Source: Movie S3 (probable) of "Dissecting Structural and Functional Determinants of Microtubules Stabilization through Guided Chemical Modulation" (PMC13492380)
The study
The authors compare paclitaxel and related microtubule-stabilizing drugs, and test how the microtubule structure each one imposes affects motor-driven transport and Tau binding.

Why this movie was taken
It belongs to a live-imaging set in undifferentiated human SH-SY5Y neuroblastoma cells. If it is S3, cells received 1 µM paclitaxel and Cy5-DBP, a fluorescent peptide that binds dynein light chain LC8 (retrograde transport); sister movies use a kinesin-1-binding peptide, other compounds or DMSO. Red is taken to be the Cy5 peptide; the grey image appears to be transmitted light. Confocal two-layer z-stacks, one about every 1.8 s for 3 min; printed clock 00:00 to 02:59 (min:s). Scale bar 10 µm.

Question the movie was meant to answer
How do the labelled particles move inside the cells during drug treatment, how far and how fast?

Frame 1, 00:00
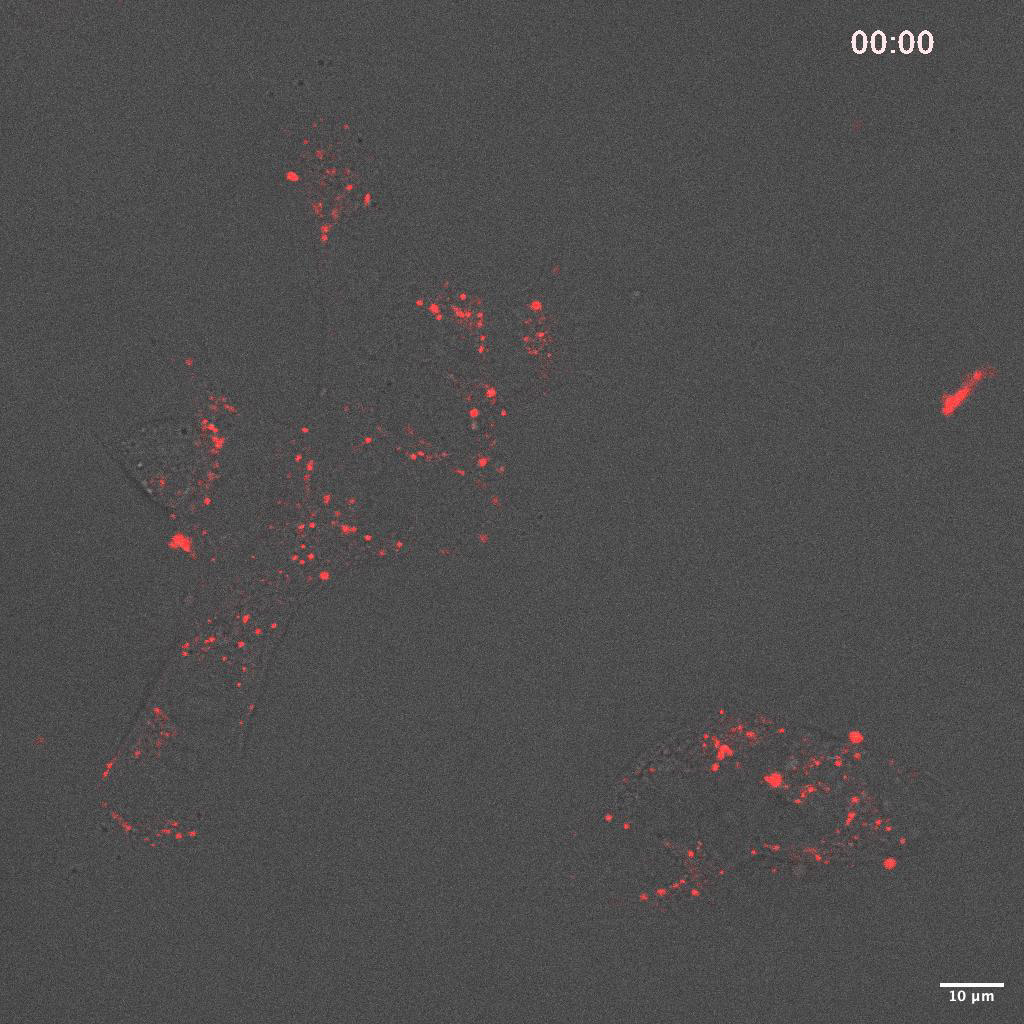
These SH-SY5Y neuroblastoma cells move organelles along microtubules, with dynein generally pulling cargo toward minus ends, often gathered near the nucleus, and most kinesins pulling outward. LC8 is a small dynein light chain, so a peptide that binds it could mark dynein-associated cargo. LC8 also binds many other proteins, though, and a peptide taken up by endocytosis would sit in endosomes or lysosomes, so a spot is not proof of an engaged motor. Paclitaxel, if it is the drug here, binds β-tubulin inside the microtubule and stabilizes the lattice, often bundling microtubules. The experiment asks whether motors still run well on tracks altered this way.

At the start the probe is concentrated in discrete puncta rather than spread through the cytosol, which suggests vesicles or clusters. Faint transmitted-light outlines show a large group of touching cells and a lower cluster of at least three: a flat left cell, an upper cell and a domed right cell. Most cells carry their puncta in granular cytoplasm beside a smooth, probe-poor nucleus, as expected if endosomes or lysosomes collect near minus ends. Thin lamellae hold few. The largest round bodies on the domed cell's outline could be peptide aggregates or blebs on its surface as easily as fused endosomes. A single frame cannot show direction, speed or drug effect; short rows of puncta only hint at shared tracks.

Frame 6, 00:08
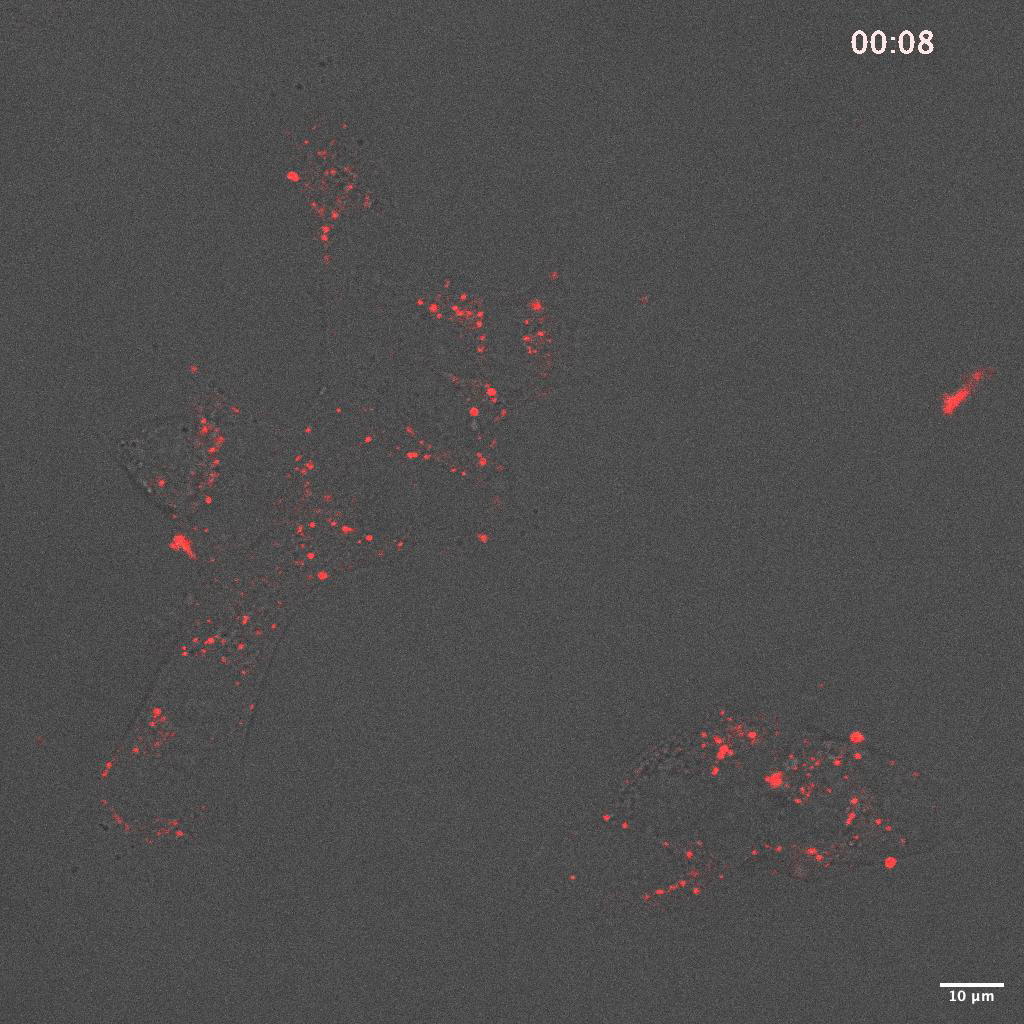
The cells hold most of the probe-bearing bodies almost in place over these 8 s, while a few smaller ones move. The large bodies in the lower cluster and the group barely shift, so the cells themselves are not drifting. They are probably tethered, paused between opposing motors, or too bulky to move quickly.

The liveliest cargo lies in a broad, thin process that rises from the cell beside the rounded upper-left cell. There a small punctum shifts about 1.5 µm outward by 00:03, dimming as it goes, then returns and ends about 1.3 µm inward of its start. That could be alternating kinesin and dynein activity on one track, though at 00:03 it is too faint to exclude a second vesicle. In a protrusion at the group's upper right corner, another punctum creeps nearly 1 µm toward the cell body.

At the narrow end of the uppermost cell's cluster, beside that cell's edge, a faint punctum becomes visible, possibly by entering the imaged layers. A lone spot in the flat left cell of the lower cluster sits in its thin periphery, far from the main cargo.

Transport is therefore sparse and mostly short-range here; without an untreated comparison, that cannot be attributed to the drug.

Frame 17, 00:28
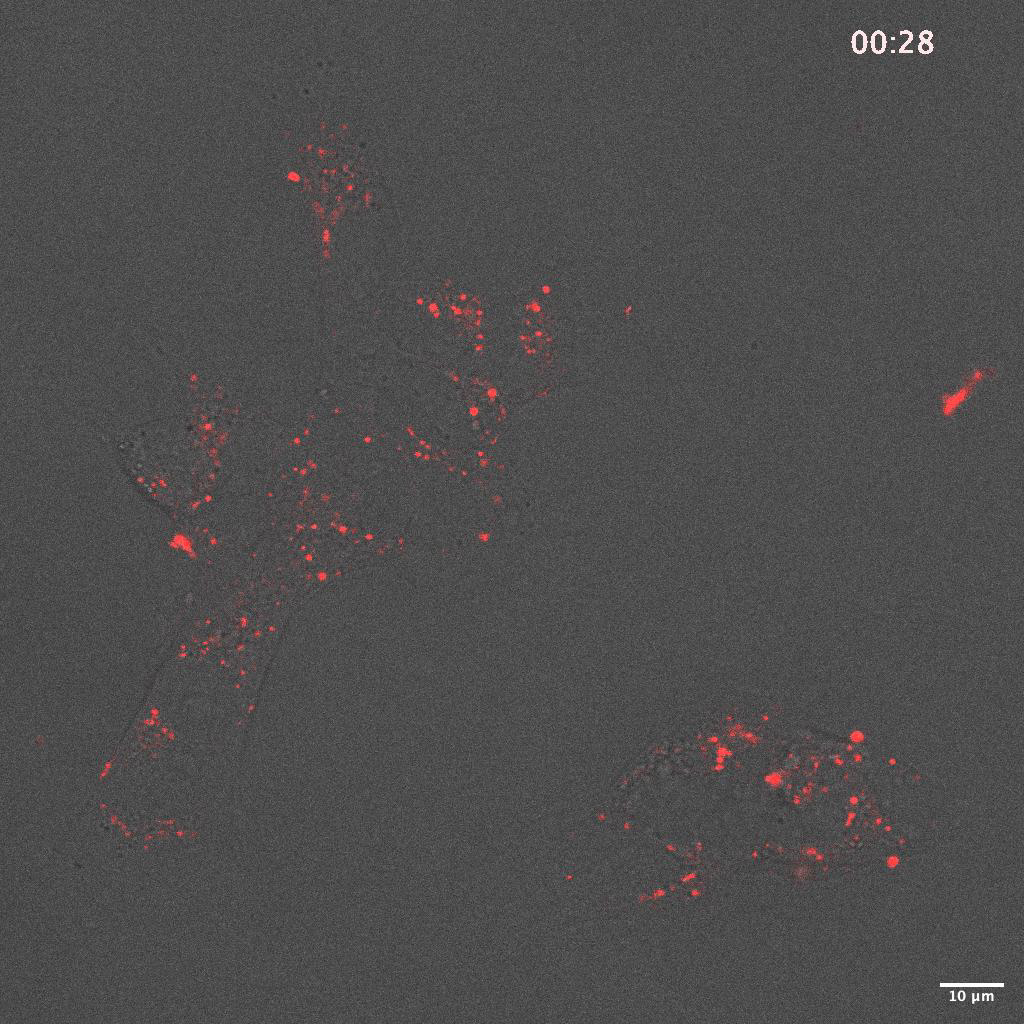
The lower cluster now shows the clearest vesicle run so far. At its upper side, a punctum that sat beside the perinuclear cargo until about 00:19 slides roughly 3 µm outward to the thin lamella by 00:26, visible at every step, then stops. Its average, near 0.4 µm/s, is below the 1.2 µm/s of dynein in living HeLa cells (PMC13016606), but frames 1.8 s apart would blend short runs and pauses. Outward travel favours kinesin if plus ends face the edge, which nothing here shows.

In the protrusion at the group's upper right corner, the punctum keeps moving toward the cell body, about 2.5 µm in 20 s and always in one direction. Near 0.13 µm/s, this smooth creep could be heavily loaded or paused dynein. Rearward actin flow carrying surface-bound probe is an alternative; it runs at 1–5 µm/min on other cells' protrusions (PMC2518865), slightly slower. Farther out, beyond the group's right edge, a fainter spot shifts irregularly. The punctum in the broad upper-left process gains about 1.3 µm inward.

Puncta at the narrow end of the uppermost cluster draw together, staying within their own cell. Whether paclitaxel slows any of this remains untested here.

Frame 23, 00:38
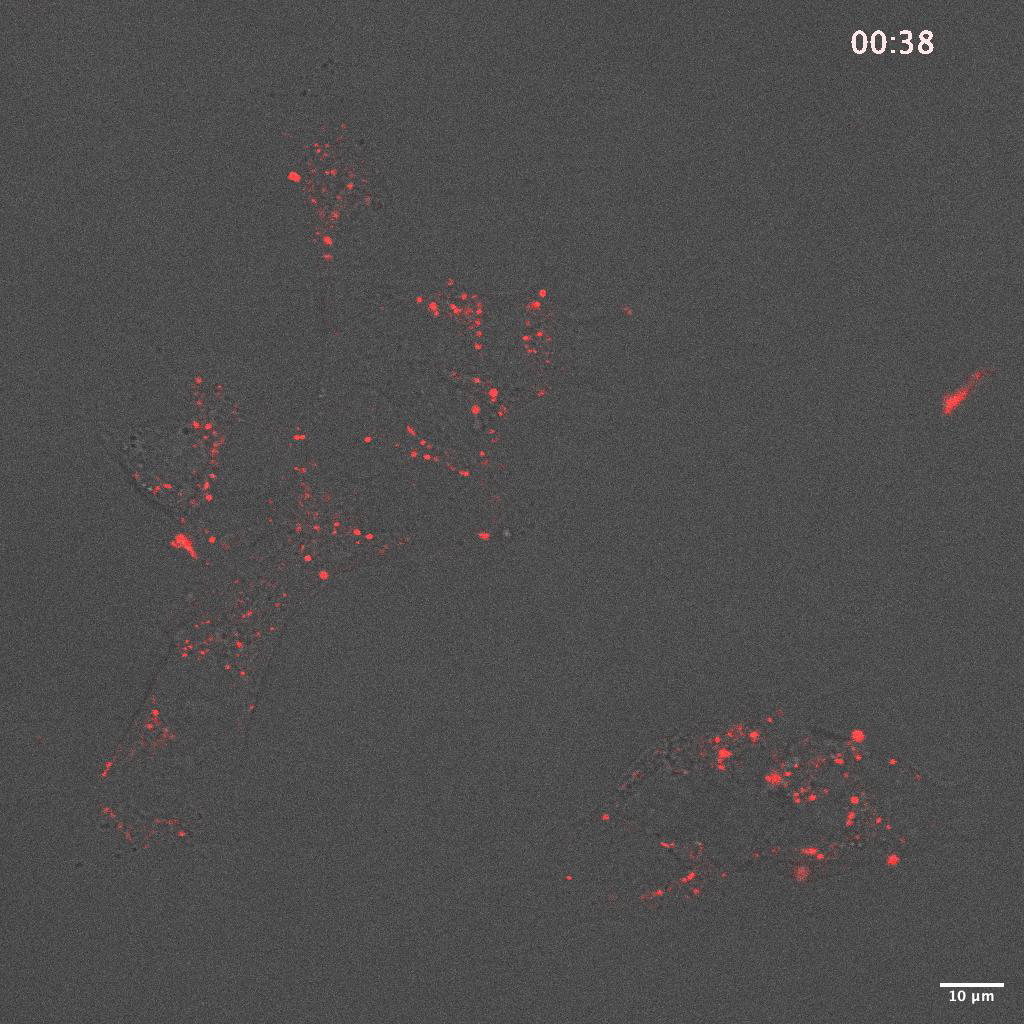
The cells keep shuffling probe-bearing bodies over short distances, without clear net transport, apart from one steady mover. In the protrusion at the group's upper right corner, the punctum continues inward without reversing, gaining less than 1 µm as it nears the cell body. Slowing there fits either a vesicle meeting crowded cytoplasm or weakening rearward actin flow.

The separate spot beyond the group's right edge behaves quite differently: it jumps about 3 µm inward by 00:31 and is back by 00:33. Such a reversal could be a fast motor switch, but no process visibly carries it along that path, so a particle diffusing in the medium is more likely.

Inside the group, the far puncta of a diagonal row brighten while holding position to within 1 µm, so they probably came into focus rather than travelled. In the lower cluster, the vesicle that ran outward at 00:19–00:26 stays near its stopping point, and in the domed cell an elongated body resolves into two neighbouring spots, more likely two touching vesicles than fission. A diffuse body at that cell's lower margin brightens in place; movement toward the focal layers explains this better than sudden probe accumulation.

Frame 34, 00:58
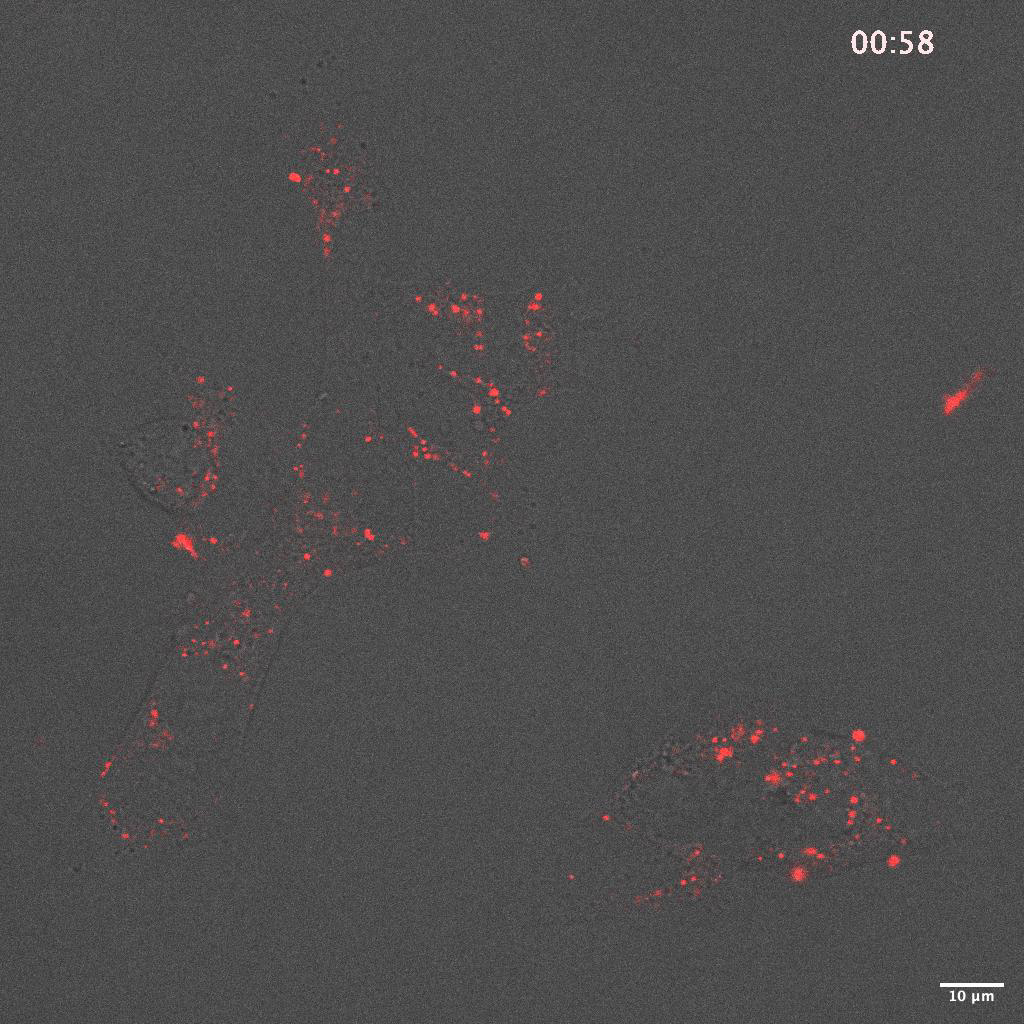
The cells again rearrange cargo over a few micrometres, while most large probe-bearing bodies stay put. In a central cell of the group, one vesicle makes a clear short run: it slides about 2 µm sideways between 00:42 and 00:49, visible at each step, and stops against another punctum. Near 0.3 µm/s on average, this fits brief motor pulls along a track shared with its neighbour; the motor cannot be named.

Elsewhere in the group, rows of puncta sharpen and an extra spot becomes visible between existing ones, while the row ends stay fixed, so the rows are filling in or coming into focus rather than lengthening. The punctum in the upper right protrusion reaches its base and stalls beside the cell's main cargo, having covered about 5 µm since the start. In the lower cluster's flat left cell, two neighbouring puncta shift roughly 0.7 µm together, so a bending track or cytoplasmic flow may carry both.

Just outside the group's lower right edge, a spot appears by 00:45 and moves about 2 µm farther out by 00:58, without a visible process beneath it, so this is not secure kinesin transport. The spot beyond the right edge is lost by 00:54. The diffuse body at the domed cell's margin sharpens in place, supporting movement into focus.

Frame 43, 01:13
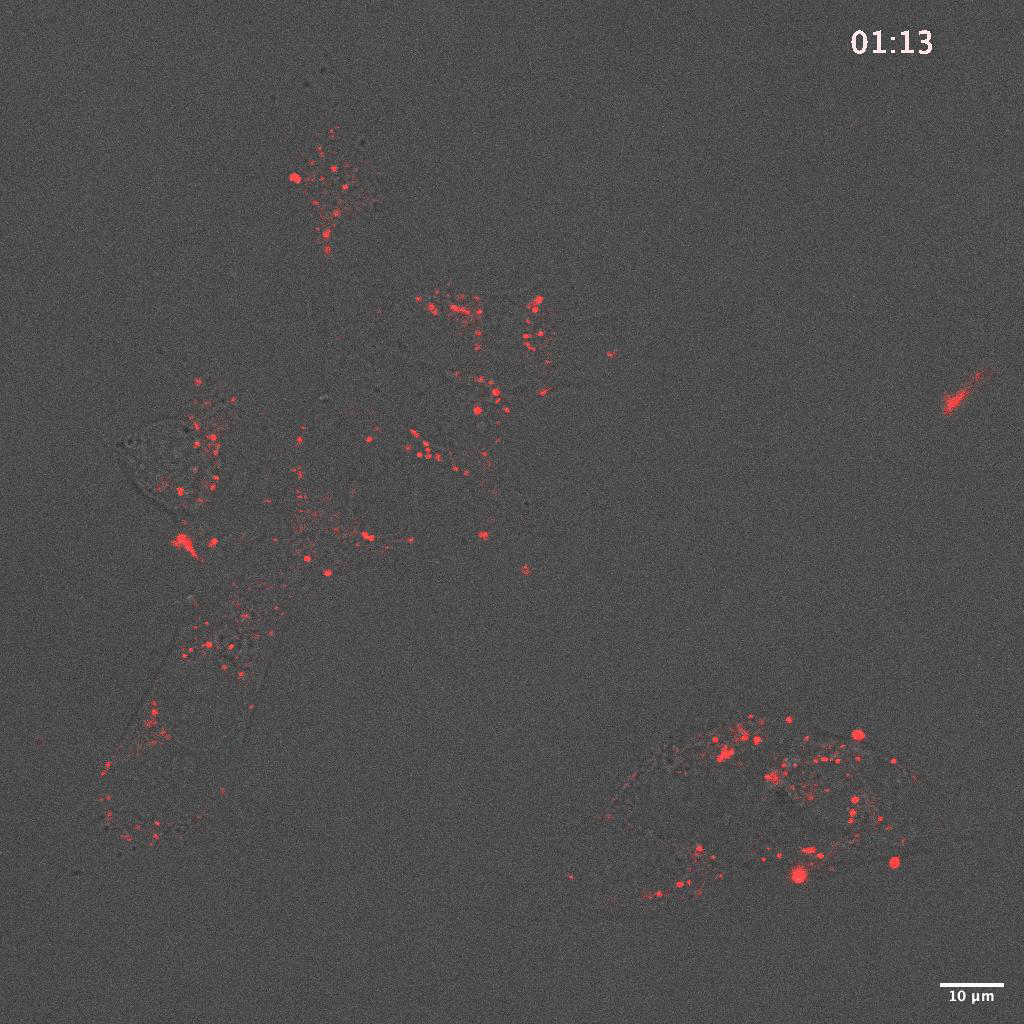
Most cargo in these cells stays parked. Over the thin lamella at the upper side of the lower cluster, a faint spot becomes visible at about 01:07 beyond the granular cargo, then shifts about 3 µm along the lamella by 01:10, brightening strongly, and rests there at 01:13. A vesicle that had been nearby at 01:03 is lost just before, so one vesicle may have run outward and then sideways. The strong brightening equally suits another body descending into the focal layers. It is therefore a weaker case than a run followed at every step, and its motor cannot be named.

Beyond the group's right edge, a small body reappears intermittently and advances roughly 3 µm inward between 01:08 and 01:13. If it is the body I reported lost, it probably left focus, as a loose particle or waving process would. The spot outside the lower right edge moves irregularly, out and partly back, which weakens kinesin transport.

In the broad upper-left process, the inward-moving punctum stays paused until about 01:12. The domed cell's marginal body brightens in place while nearby deeper puncta dim, again favouring a focus change over probe accumulation.

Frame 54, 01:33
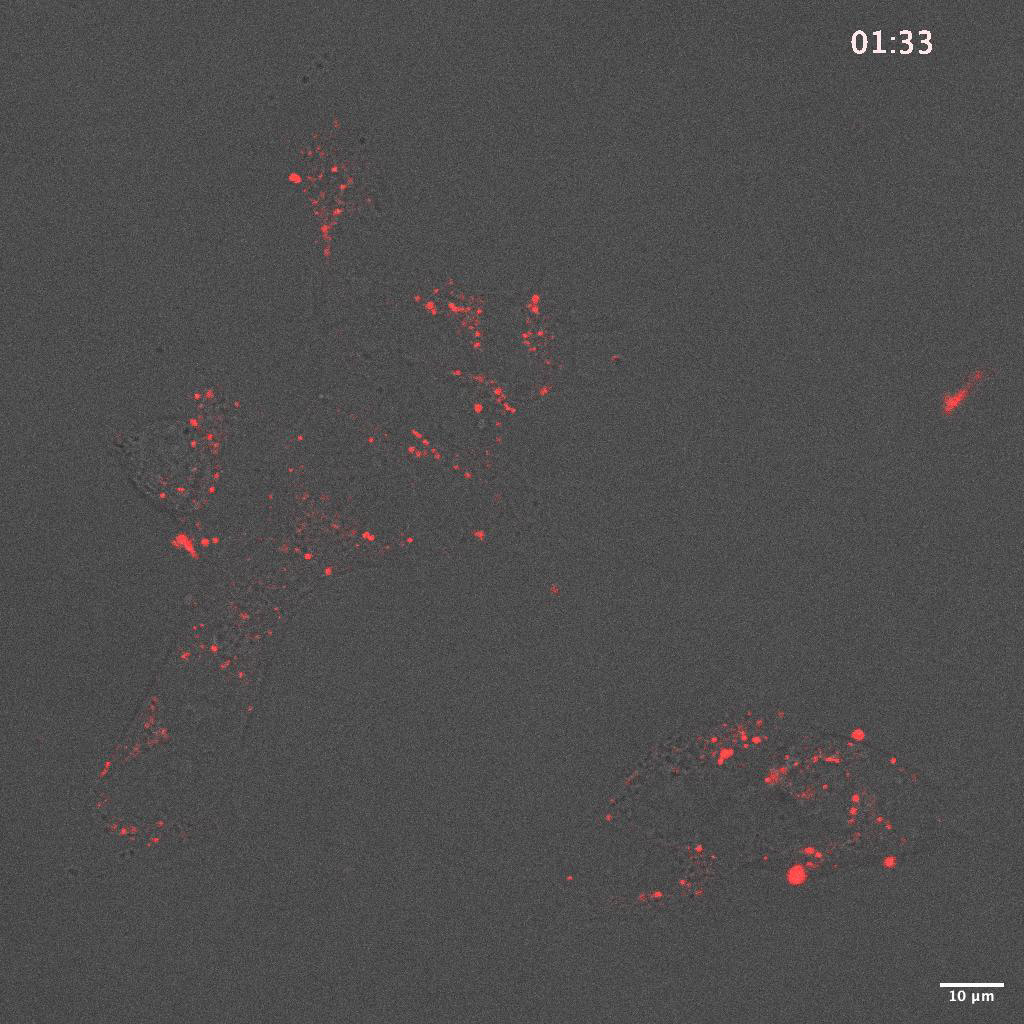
The cells now deliver two short vesicle runs between long pauses. In the broad upper-left process, the punctum that had paused near its base moves about 2.7 µm toward the cell body between 01:12 and 01:19, then only creeps until 01:33. That run-and-pause pattern, averaging nearly 0.4 µm/s during the run, is what dynein would give if plus ends face the process tip; actin flow would be expected to be slower and steadier.

In the flat left cell of the lower cluster, a punctum leaves its neighbours and slides about 2 µm outward along the row between 01:15 and 01:24, joining the next body in line. The straight path along existing puncta supports a shared microtubule track.

The longest displacement is probably not motor transport. The spot beyond the group's lower right edge drifts irregularly outward by 4 to 5 µm, changing shape, with no visible process beneath it; a loose vesicle or peptide aggregate explains this better. Another bright body, near the uppermost cell's edge, is visible only at about 01:20, also suggesting floating probe.

Beside the domed cell's marginal body a punctum becomes visible while one farther along is lost, but I cannot connect the two.

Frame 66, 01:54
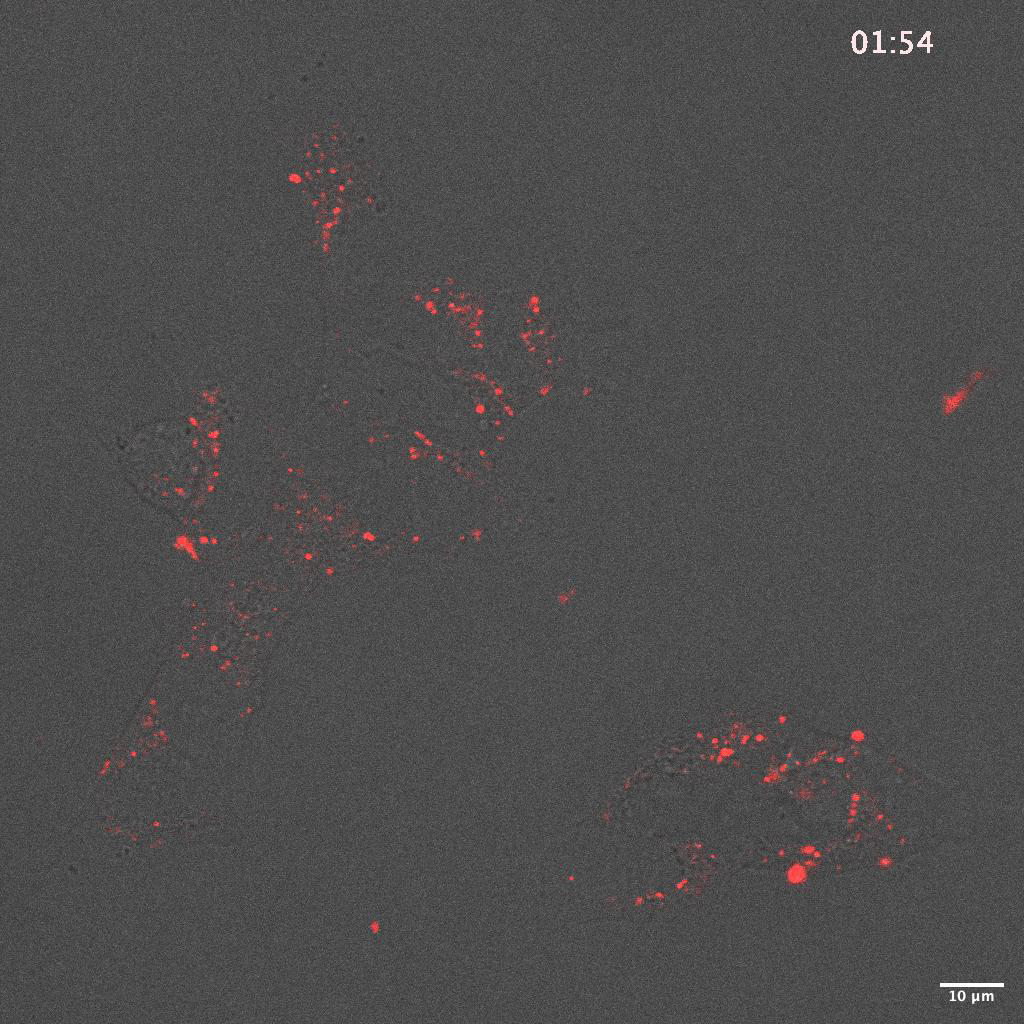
Cargo in these cells stays largely confined. The best new hint of local vesicle movement is in the domed cell of the lower cluster, where a punctum is now visible about 2 µm from an existing one near the big marginal body, which does not move. In the nearby column, an extra punctum also sits between spots that were already there. Vesicles could have slid in on shared microtubules, separated from neighbours, or entered the focal layers. No run connects them to a source.

The small body beyond the group's right edge shifts inward and sideways by about 7 µm overall, roughly half of it between 01:50 and 01:54. That is near 1 µm/s, fast enough for dynein, but its oblique path, irregular steps and intermittent visibility suit a loose, diffusing particle better.

In the open medium between the cells, a bright body appears at 01:36, is lost, then is seen again at 01:50 and 01:54, which supports free probe aggregates. The group's lower-left puncta dim without visibly leaving, probably through a local focus change.

